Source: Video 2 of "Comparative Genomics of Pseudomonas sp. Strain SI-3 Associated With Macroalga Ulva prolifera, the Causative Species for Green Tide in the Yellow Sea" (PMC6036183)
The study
The authors look for bacteria living with the green macroalga Ulva prolifera, isolate one bacterial strain from surface-sterilised algal tissue, sequence its genome and compare it with the genomes of 20 Pseudomonas stutzeri strains.

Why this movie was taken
Complete algal cells and protoplasts were examined by microscope before the isolation work; Video 1 is of the thallus and this one is of a protoplast, prepared by enzymatic digestion. The view is a single panel from an optical microscope, at a stated magnification of 600X. No stain or fluorescent marker is mentioned, so colours are probably those of the unstained sample. The protoplast is spherical. The frames carry no labels, clock or scale bar, and the frame interval and real duration are not stated. The paper does not say whether this sample was surface-sterilised, or identify the other particles and debris in the field.

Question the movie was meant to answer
Are there bacteria inside the protoplast of U. prolifera or not, and what movement, if any, is seen within it?

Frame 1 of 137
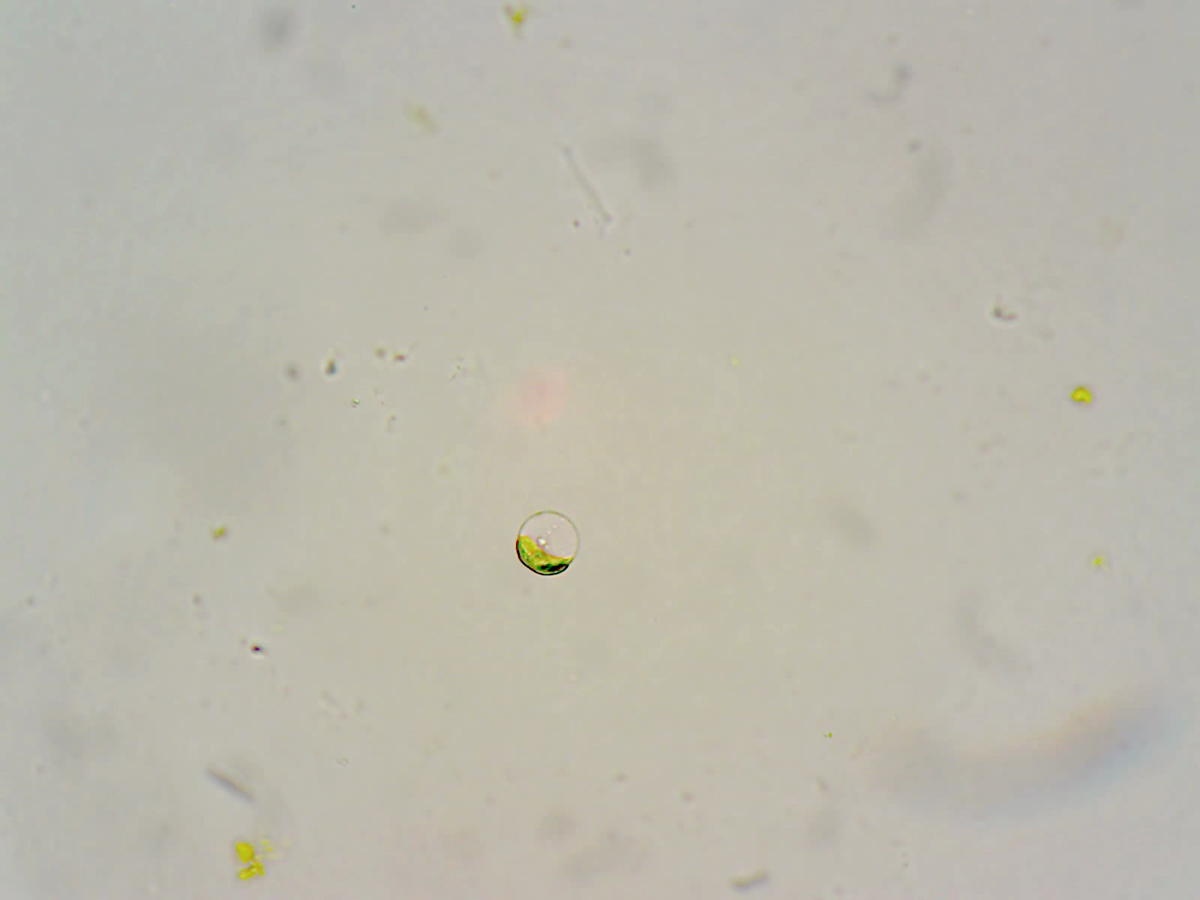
The subject is a single Ulva prolifera cell stripped of its wall by enzymes, leaving the plasma membrane as its outer boundary. Without the wall to shape it, the protoplast rounds up under membrane tension and survives only while the medium balances it osmotically. Its smooth, unbroken, circular outline suggests an intact membrane. Chlorophyll provides the natural contrast: the chloroplast lies as a dense cup against one side of the cell, as expected for the single parietal plastid of Ulva. The clear remainder is probably mostly a large vacuole, with a thin film of cytoplasm pressed against the membrane.

In that clear space, one bright refractile body sits by the inner edge of the chloroplast, with a few smaller dots beyond it. These could be bacteria, but lipid droplets, vacuolar granules or bits of cytoplasm would look similar in unstained light, and some might lie above or below the cell. The movie tests whether such particles move inside the protoplast, and how: Brownian jiggling, streaming driven by the cell's cytoskeleton, or self-propelled swimming. A single frame cannot show motion. The small pigmented clumps elsewhere are probably remains of cells burst during digestion, so material released from cells, and possibly free bacteria, may also surround this one.

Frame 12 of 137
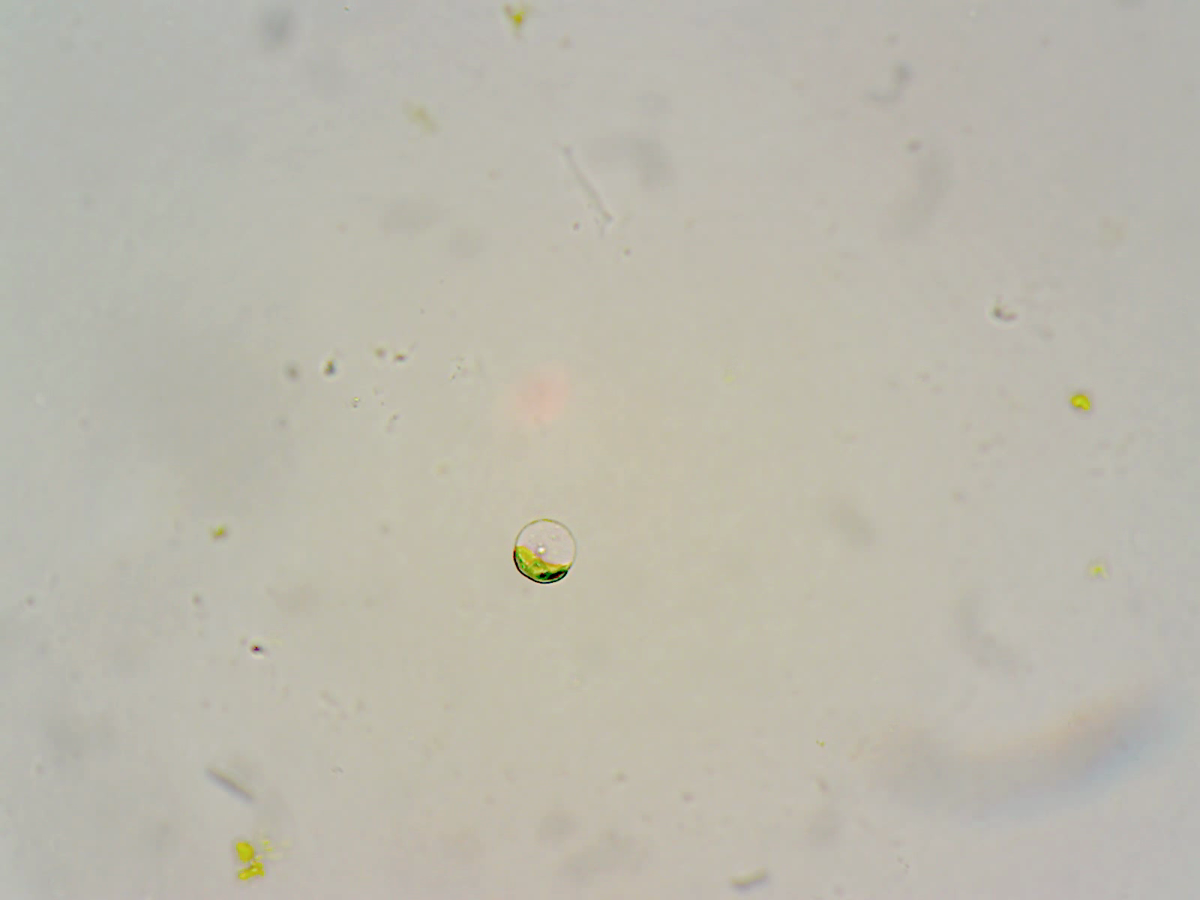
The contents of the protoplast's clear space are moving relative to the cell itself, which suggests that at least some of these particles are suspended in fluid, probably the vacuolar sap. The bright body has shifted a small fraction of the cell's diameter away from the chloroplast's flank, and the fainter dots beyond it no longer form the same pattern. The chloroplast stays nearly fixed against the membrane, tilting very slightly at most, so rotation of the whole cell does not easily explain the rearrangement. Small, uncoordinated shifts like these fit Brownian motion of granules, droplets or non-swimming bacteria; so far no particle shows a sustained swimming run or shared streaming path, though dots may also be passing through focus.

The protoplast also drifts slowly. Two pigmented clumps across the field move the same way while other particles stay put, so the medium is probably carrying the free-floating material. The cell's outline remains round and unbroken, with no sign of swelling or leakage.

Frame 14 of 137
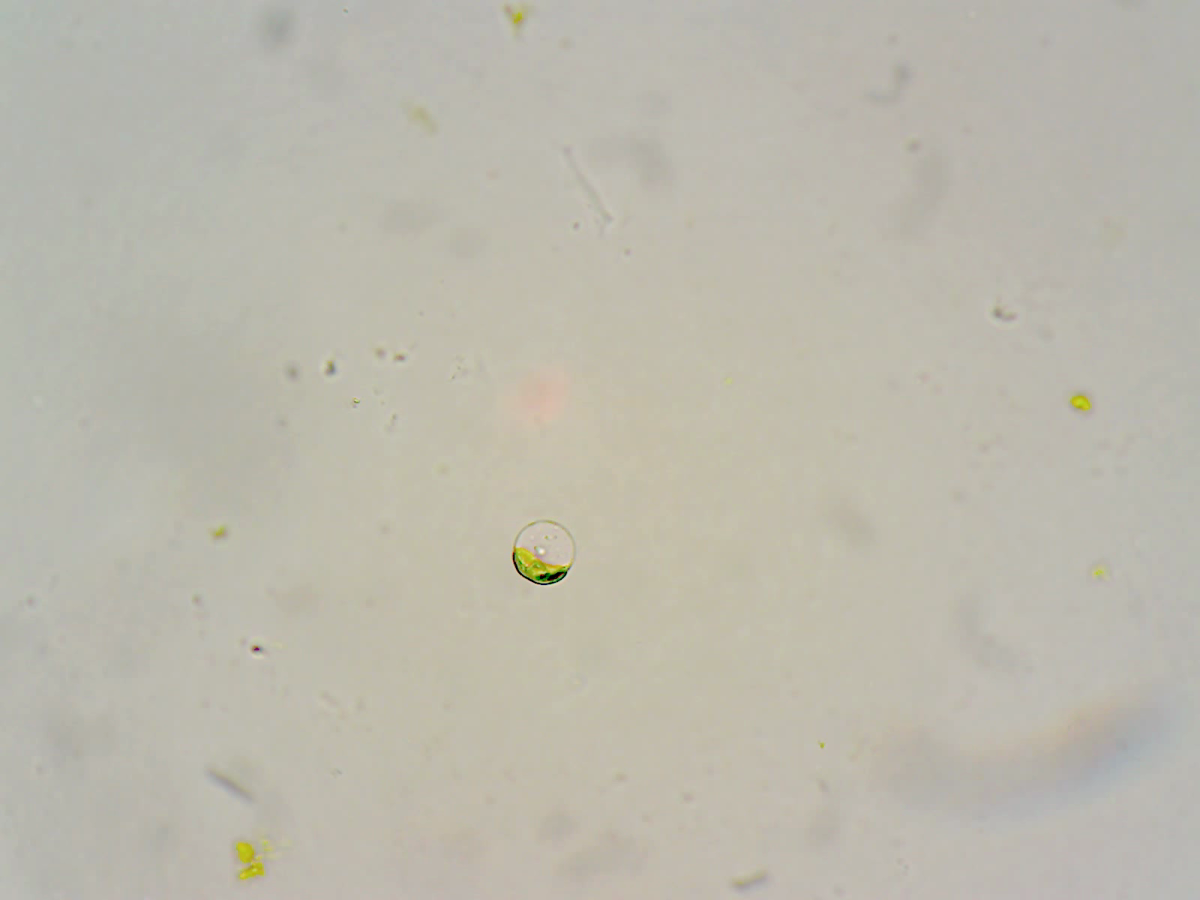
The small particles in the protoplast's clear space keep rearranging, and over only two frames, while the bright body barely moves relative to the chloroplast. Beyond it, two dots now sit side by side as dark-edged specks where the dots were fainter and more scattered. Another dark-edged speck now shows against the bright body, on the side toward the plasma membrane. These specks may have moved sideways or come up or down into focus, so I cannot match each one to an earlier dot.

Smaller particles moving more than the larger body is what thermal jostling in a watery vacuole would give, though the bright body could also be held near the chloroplast by cytoplasm. Two frames cannot exclude brief bacterial swimming, and the specks' shape does not separate bacteria from granules. The chloroplast keeps its shape and orientation and the membrane stays round while the whole cell drifts slightly, so neither cell rotation nor deformation accounts for the rearrangement.

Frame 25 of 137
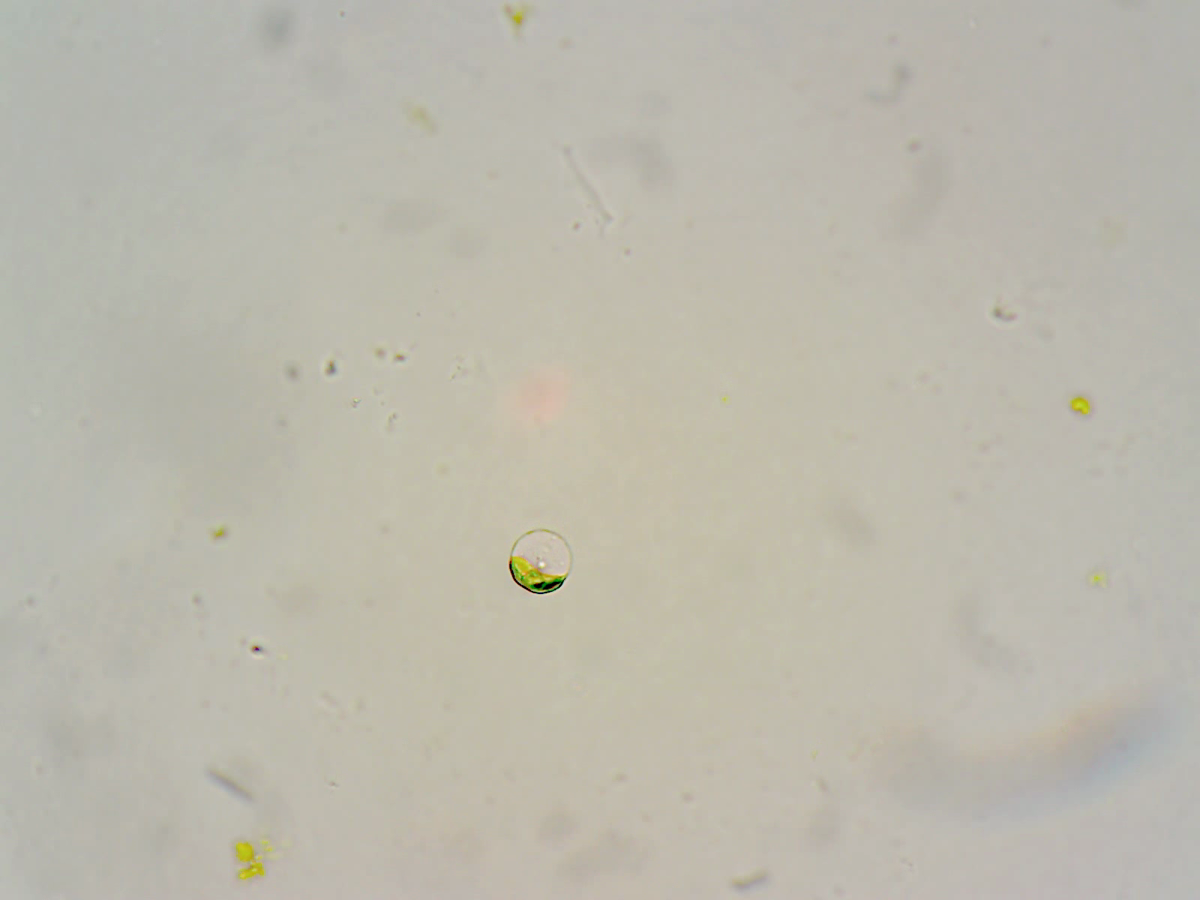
The bright body is mobile after all: it has shifted by roughly a tenth of the cell's diameter, away from the chloroplast's raised flank and deeper into the hollow of the cup. This weakens my earlier suggestion that cytoplasm holds it in place, though a loose tether remains possible. It changes position gradually, without a dash, and the chloroplast keeps its orientation, so the body is moving within the cell rather than being carried round by rotation.

The paired dark-edged specks are no longer distinct; fainter dots lie scattered between the bright body and the membrane. They have probably dispersed or changed focal depth. Such irregular wandering still favours passive motion in fluid, probably vacuolar sap. It does not identify the particles as bacteria, and weak swimming or local streaming cannot be ruled out.

The protoplast drifts on, still round and intact, and a small free pigmented clump moves similarly, supporting transport by the medium.

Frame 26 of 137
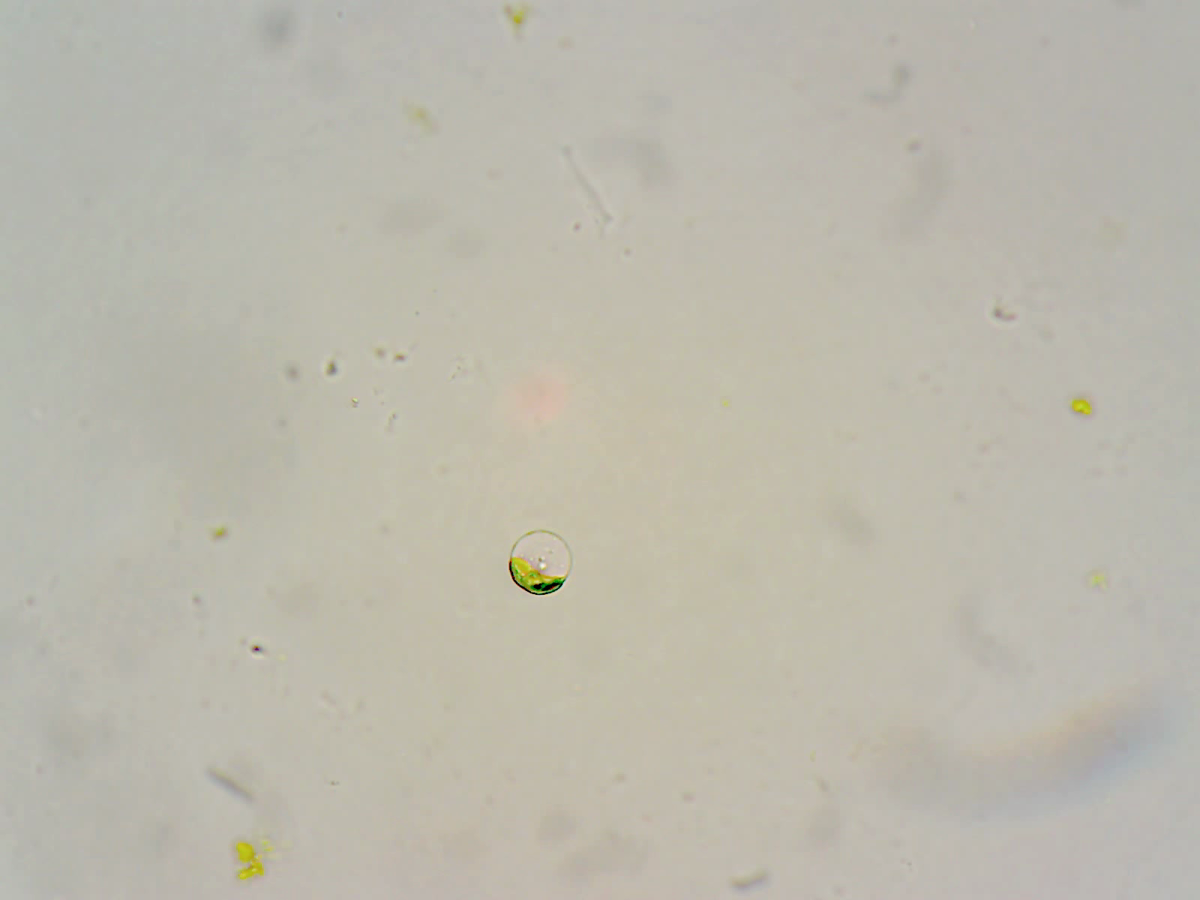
The protoplast's small inclusions have not thinned out: several dark-edged specks are distinct again only one frame later, including a close pair between the bright body and the far membrane, one beside the bright body, and a few dots near the chloroplast's raised flank. I suggested the earlier pair had dispersed, but brief loss of visibility now seems at least as likely, though I cannot confirm these are the same particles. Specks bobbing through a thin focal plane would do this; a change in video sharpness could too, as some debris outside the cell also looks crisper, so this is weak evidence for movement.

The bright body keeps its place in the chloroplast's hollow, and both shift very slightly with the cell, so its earlier displacement was not continued here. No speck makes a traceable run and no shared flow appears, leaving passive jostling the simplest reading and the particles' identity open. The membrane remains round and intact.

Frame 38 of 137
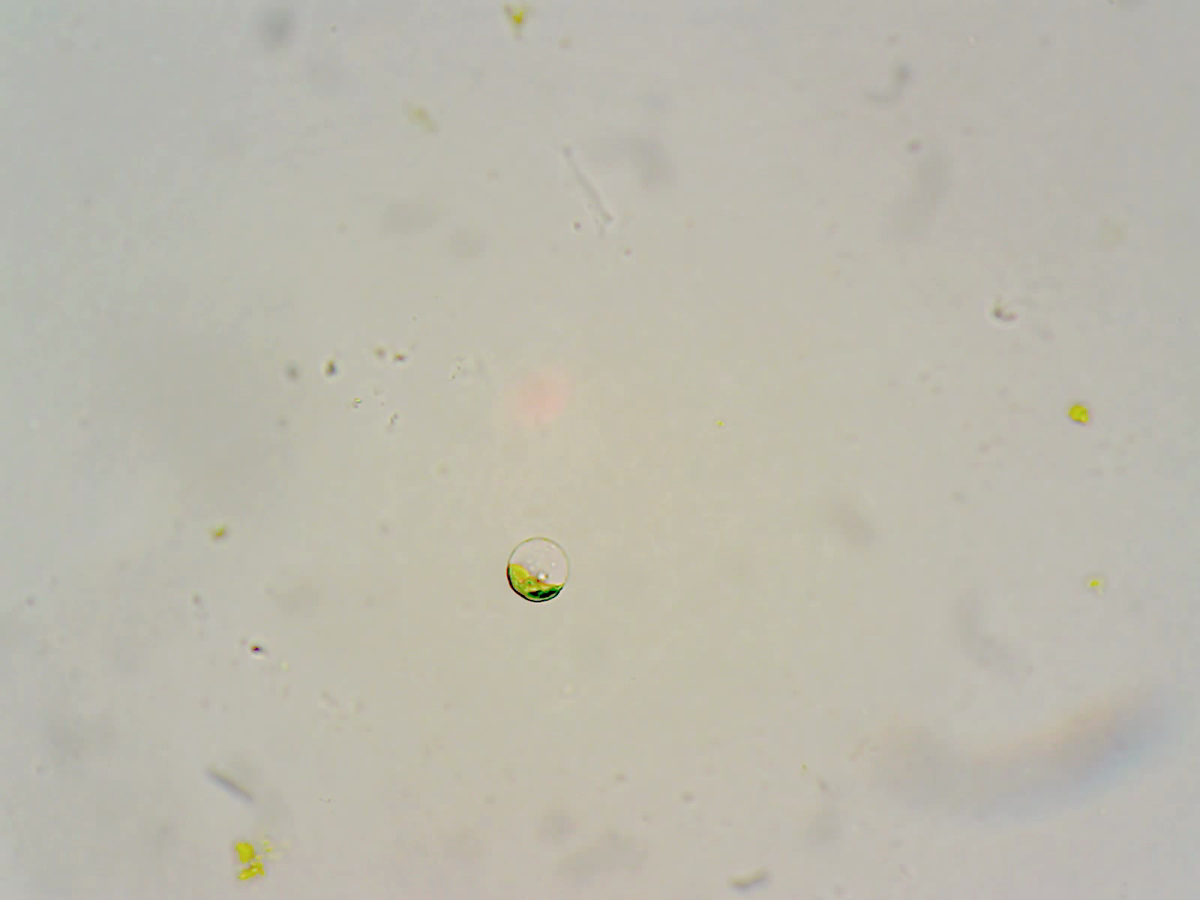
The bright body keeps wandering through the protoplast's interior. It slides about 12% of the cell's diameter along and toward the chloroplast by frame 36, reaches the plastid's inner edge, then comes partly back, ending about 7% from where it started. The outward leg continues its earlier movement, but the reversal argues against a steady flow or one-way pull and suits Brownian motion, with the plastid perhaps acting as a barrier. It makes no sustained swimming-like run, and the chloroplast tilts too little to carry it there.

Some smaller inclusions can now be followed for several frames. A bright dot on the side away from the raised flank stays visible from about frame 33 onward, shifting back and forth a few percent of the diameter at a time, while a dark-edged speck wanders from the middle of the clear space to near the far membrane. They move independently, as particles loose in fluid would, but nothing distinguishes bacteria from granules.

The intact, round protoplast drifts about an eighth of its diameter, and two free pigmented clumps move in much the same direction while other debris stays put, again consistent with transport by the medium.

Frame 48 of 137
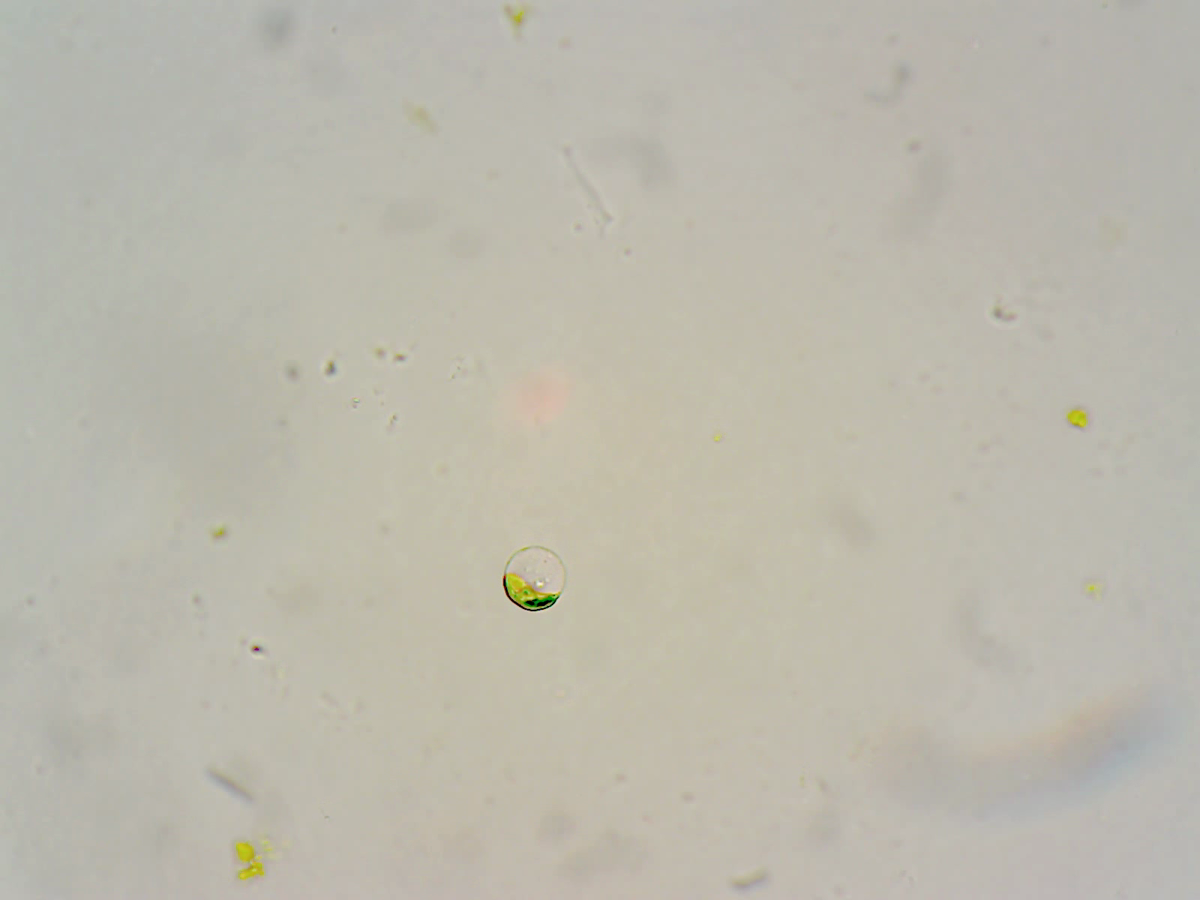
The bright body has stopped advancing toward the plastid. It wanders back and forth within the hollow of the chloroplast's cup and ends just clear of the edge, a net shift of about 3% of the cell's diameter. A persistent flow or a pulling strand would more likely have kept it moving or pinned it, so this fits a Brownian particle wandering near a surface, although a loose cytoplasmic tether would also allow it.

Dark specks repeatedly lie against the body, now on the side away from the raised flank, now facing the clear membrane. Either one small particle lingers and shifts around it, or several come and go; a brief, loose association is possible, but overlap at different depths would look the same. A fainter bright dot farther out, followed through most of the interval, jitters without a swimming run and without moving with the body. These particles could be bacteria, granules or droplets.

The medium still appears to carry the intact protoplast, which drifts about 15% of its diameter with almost no rotation while two free pigmented clumps shift in a similar direction.

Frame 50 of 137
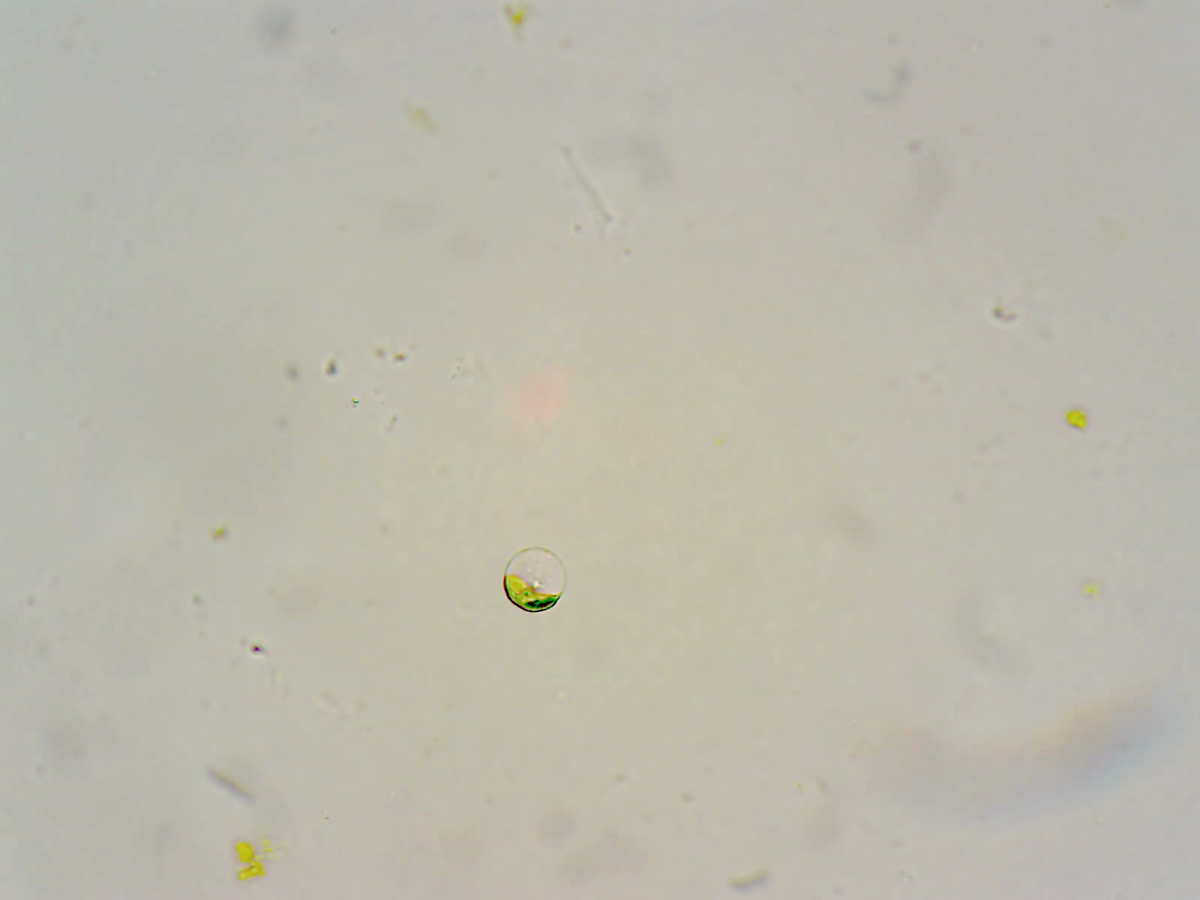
The bright body now moves sideways within the chloroplast's hollow, by about 5% of the cell's diameter in two frames, mostly in the second. It heads back toward the raised flank it left earlier, while the chloroplast and membrane barely move. This reversal further weakens the case for a steady internal flow or one-way pull and fits random thermal wandering, though a loose tether would also let it swing back and forth. The body also looks less round, so a change of focal depth, or overlap with a smaller particle, may account for part of the apparent step.

The fainter companion and the dark-edged speck farther into the clear space are no longer distinct, and several small bright dots lie scattered there instead. The companion therefore shows no sign of being firmly attached to the body, but focus could have hidden it. Such short, irregular changes are not a swimming run, and they do not identify the particles as bacteria.

